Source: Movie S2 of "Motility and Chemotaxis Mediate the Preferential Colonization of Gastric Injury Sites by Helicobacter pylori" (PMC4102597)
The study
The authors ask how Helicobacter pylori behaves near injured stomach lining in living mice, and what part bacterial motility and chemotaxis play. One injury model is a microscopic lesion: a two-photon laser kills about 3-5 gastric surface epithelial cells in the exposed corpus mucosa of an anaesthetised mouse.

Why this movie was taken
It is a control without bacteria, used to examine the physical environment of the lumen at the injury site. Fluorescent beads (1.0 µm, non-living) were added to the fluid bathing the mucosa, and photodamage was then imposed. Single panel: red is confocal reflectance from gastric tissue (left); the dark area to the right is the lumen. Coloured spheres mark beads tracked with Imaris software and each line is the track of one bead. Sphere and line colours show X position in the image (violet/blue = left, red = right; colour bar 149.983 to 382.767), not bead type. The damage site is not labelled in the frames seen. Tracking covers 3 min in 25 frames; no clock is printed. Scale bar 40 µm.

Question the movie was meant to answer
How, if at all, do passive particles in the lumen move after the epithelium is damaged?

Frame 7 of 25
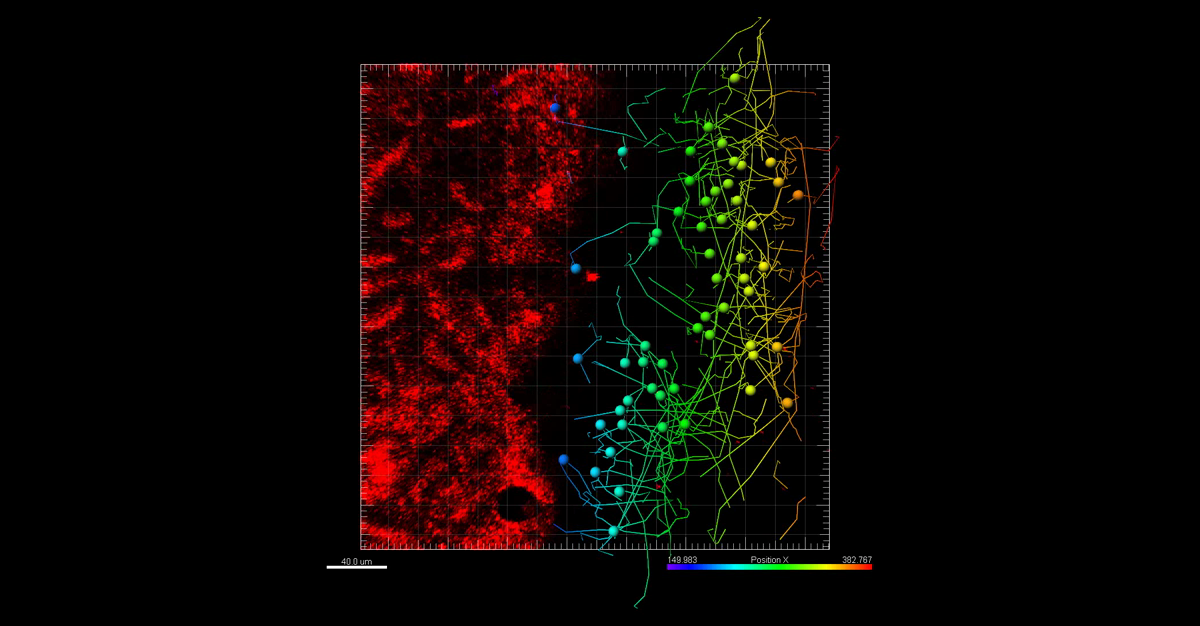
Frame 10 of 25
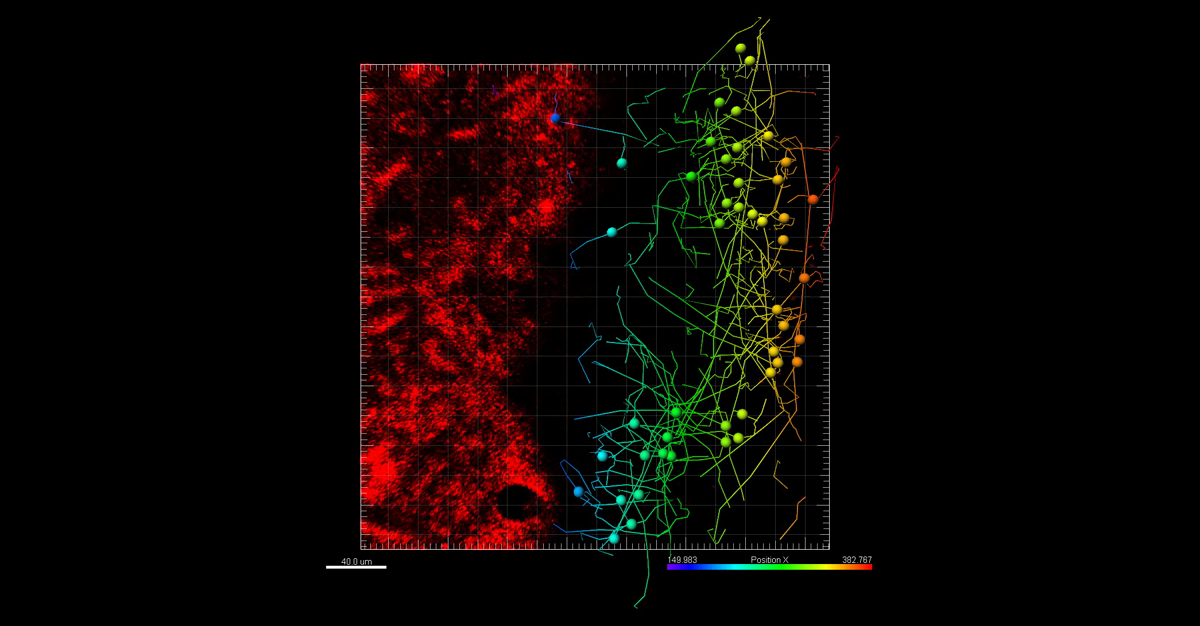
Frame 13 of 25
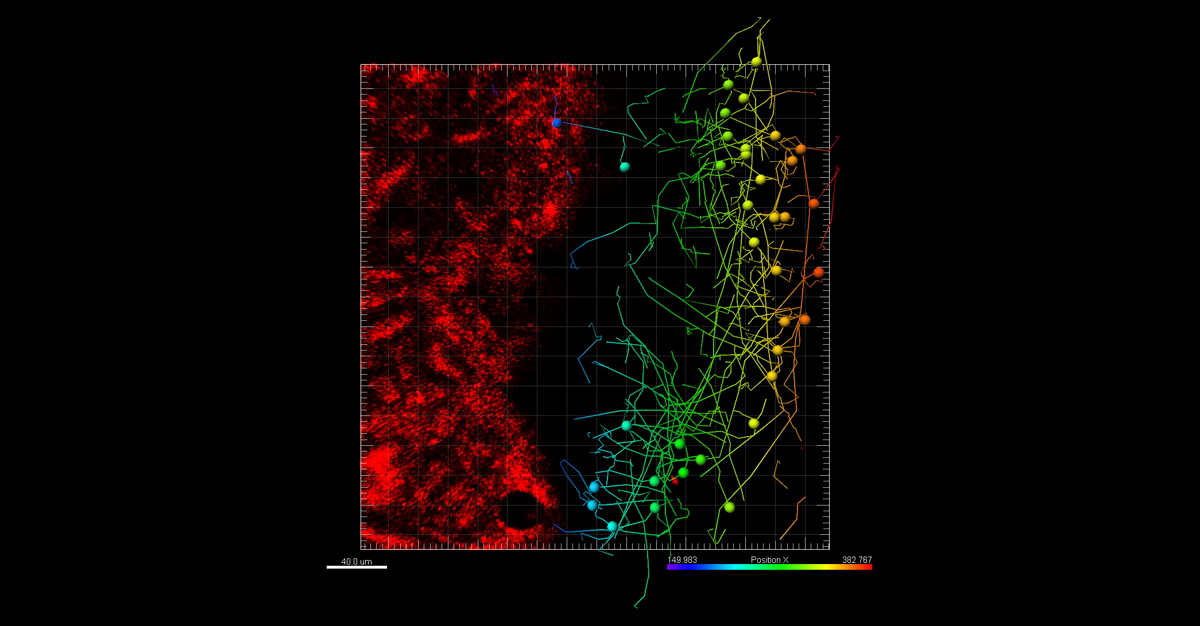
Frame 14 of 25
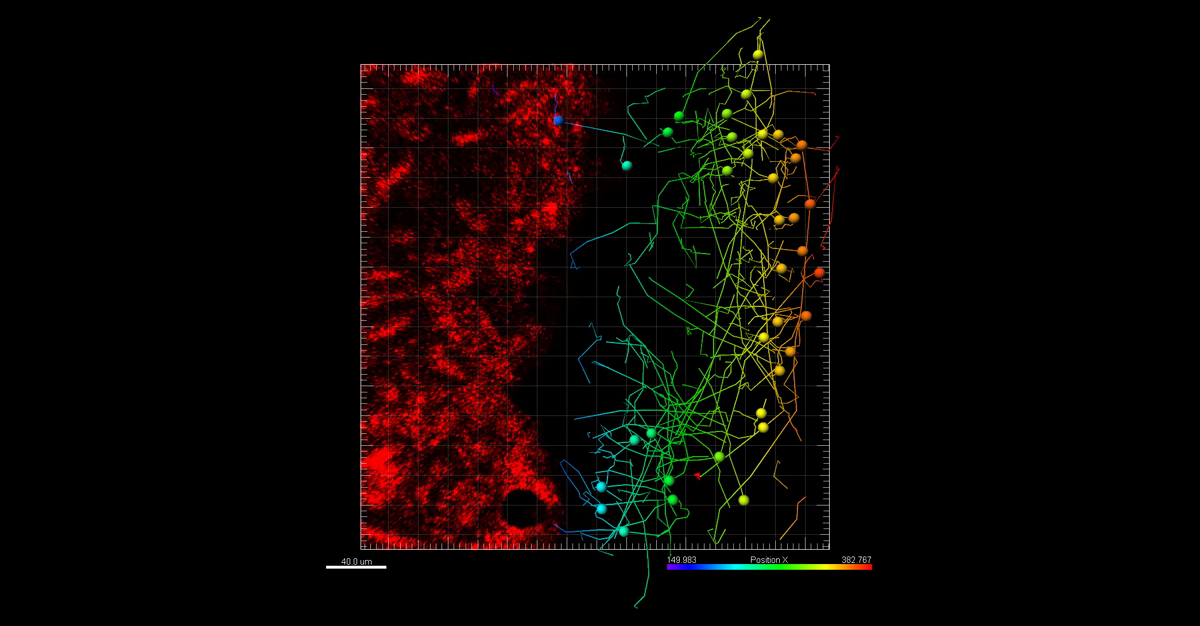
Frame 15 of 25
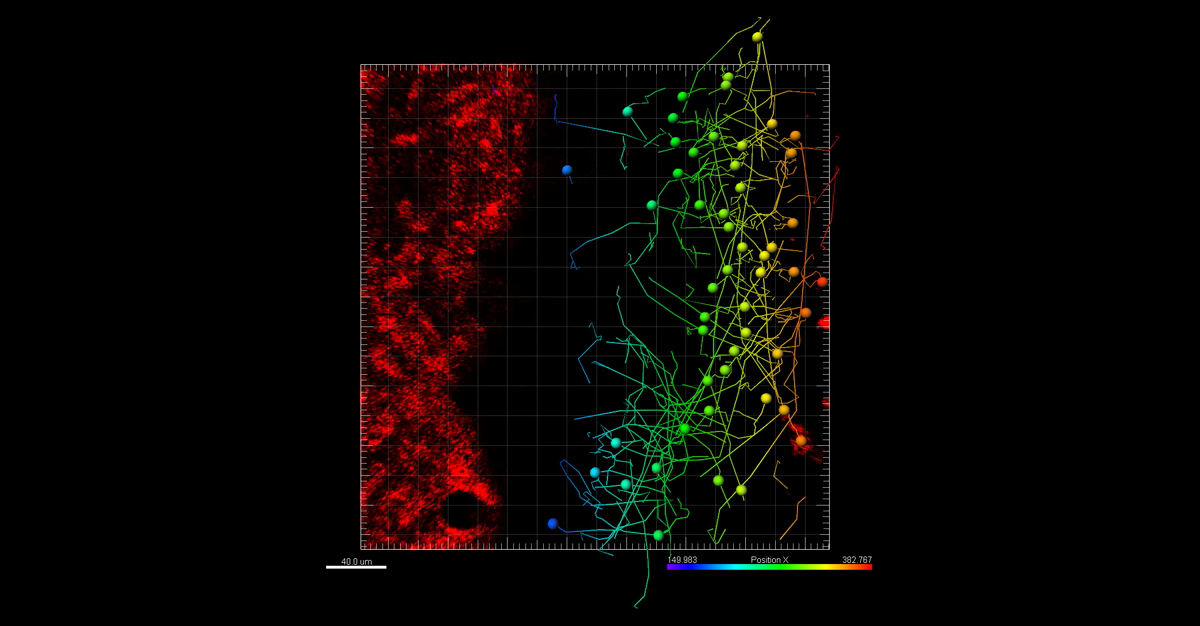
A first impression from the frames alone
The displaced volume looks far larger than a few dead cells could supply. Tracked beads shift outward by tens of micrometres along roughly 100 µm of mucosa, and the zone stays empty. If a patch about 100 µm wide also extends about 100 µm in depth (an assumption, because one plane is shown), a 35 µm shift displaces around 0.3 million cubic µm. A cell about 10 µm across holds roughly a thousand cubic µm, so 3-5 cells fall short by about two orders of magnitude. A continuing source (interstitial leak, gland or mucus discharge, swelling mucus) or fluid entering from outside the plane would be needed. The later outflow in frames 18-21 also fits a continuing source better than one expulsion.

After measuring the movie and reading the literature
Tiny stomach wound clears a large bead-free space
In one recording, after a laser kills a few stomach-lining cells, beads in the fluid above move about 33-36 µm away within about 36 seconds, sweeping more space in the image plane than those cells' own contents could fill, but a single optical plane cannot show whether the filling material leaked from the wound, swelled as mucus, or slid in from the side.

What fills the emptied space was not measured: there is one optical plane, no leak dye, no undamaged bead run, and apparently one recording. What follows holds for that one lesion.

The paper reports that beads move away from the stomach lining after laser damage and infers fluid flow. The first reader asked whether 3-5 dead cells could supply the volume.

The movement is real. Before the episode, 41 of 175 bead links move outward by over 2 µm and the net shift is zero; over five steps from frame 7, 135 of 160 do, summing to 36 µm and about 11,800 µm² swept. Starting the tracker with no expected motion gives 33 µm and 11,200 µm². Starting it 15 pixels leftward reverses two steps, using half as many links, so the exact distance is uncertain. Without any linking, the near zone empties from 12-20 beads to 0-3. Deep tissue barely moves. Movement spans nearly the whole field, wider than stated. A shared 39 µm jump at frame 14 to 15 is a field shift. The later outflow is a fading tail.

The volume argument survives in a narrower form. Within one plane, depth drops out: cells of about 100 µm² section (assumed) give 300-500 µm², 22-39 times too little. But the visible wound is larger: 1,200-4,200 µm² of tissue is lost depending on threshold, and the paper plots peaks of about 2,500-3,500 µm² in controls. Against that the shortfall is about 3-10 fold, not a hundred. The stronger point is an inference: burst cells conserve volume, so their contents only fill the hole they leave. Something must enter or swell.

Three sources remain open. Leak: stripped tracheal lining promptly exudes plasma (PMC11150058). Mucus: secreted mucins absorb over 100 times their mass of water (PMC3776272), and a gel excluding beads could displace them with no net flow from tissue. Sideways inflow: shift falls with distance, and beads lost from the interior rise from 25 of 202 to 76 of 248, as motion out of the plane, or missed links, would give. The bead-free gap at 10 minutes argues against bead-bearing bath refilling it.

Nothing here repeats independently: Movie S1 has no tissue, and ΔmotB has a gap before damage. Fig S9 shows ulcer pH only.

Verdict: observation confirmed; cell contents alone are insufficient; 'two orders of magnitude' and a continuing tissue source are not established.

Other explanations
1. Out-of-plane or recirculating inflow, no net tissue flux (~30%). For: shift falls with distance, zone wider than the lesion, interior turnover rises from 25/202 to 76/248. Against: inflowing bath would normally carry beads, yet the zone stays largely bead-free to frame 25 and, in Fig 9B, to 10 min. A bead-poor near-surface layer could still slide in.
2. Mucus gel release or swelling (~20%). For: secreted airway mucins take up >100 times their mass of water (PMC3776272), so a gel that excludes beads could displace them while absorbing bath water, with no net volume leaving tissue; the gap persists. Against: no mucus label; mouse ileal mucus lets 1 µm beads in (PMC3865249); gastric mucus not tested there.
3. Expulsion of dead-cell contents or debris alone (<5%). A debris blob sits at the edge in frames 6-7, but volume does not balance.
4. Stage drift or breathing in frames 7-14 (<3%). Deep tissue moves no more than about 2 µm/step. It does explain the 14->15 jump.
5. Tracking error (<5% for the outward direction; larger for the exact distance). The link-free counts show emptying.

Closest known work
Nearest: PMC4102597 (opened), the same experiment and outward flow. Left as new: a time course, an in-plane swept area, and the point that the dead cells' contents do not account for it, in one lesion.
PMC11150058 (passages read): review; removing small patches of guinea-pig tracheal epithelium promptly opens venules and bulk plasma covers the patch. Same idea of efflux at an epithelial gap; differs in organ, tracer and absence of bead flow.
PMC3776272 (passages read): mucins take up >100-fold their mass of water; airway, supports a rival.
PMC3865249 (passages read): 1 µm beads enter mouse ileal mucus; no injury.
PMC7061093 (passages read): laser damage to 1-2 gastric organoid cells, dead cell expelled into lumen; no fluid measured in the passages read.
Ten searches, two directly on injury-driven flow, found no volume budget; the paper's refs 11, 12 and 28 were not read.

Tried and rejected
Stage shift as cause of the main episode: rejected. Late burst at frames 18-21 as a separate event: rejected, weaker than steps 15-17 and only 66/144 links outward. Linking guess as the sole source of outward motion: rejected, since a zero guess gives 32.7 µm, though a -15 px guess reverses steps 8-9 with half the links. In-plane fanning around the lesion: no dy-y correlation (0.05). Bead diffusion to tell gel from fluid: undecided, scatter 2-4 µm. Fig 9B as an independent repeat: apparently the same recording.

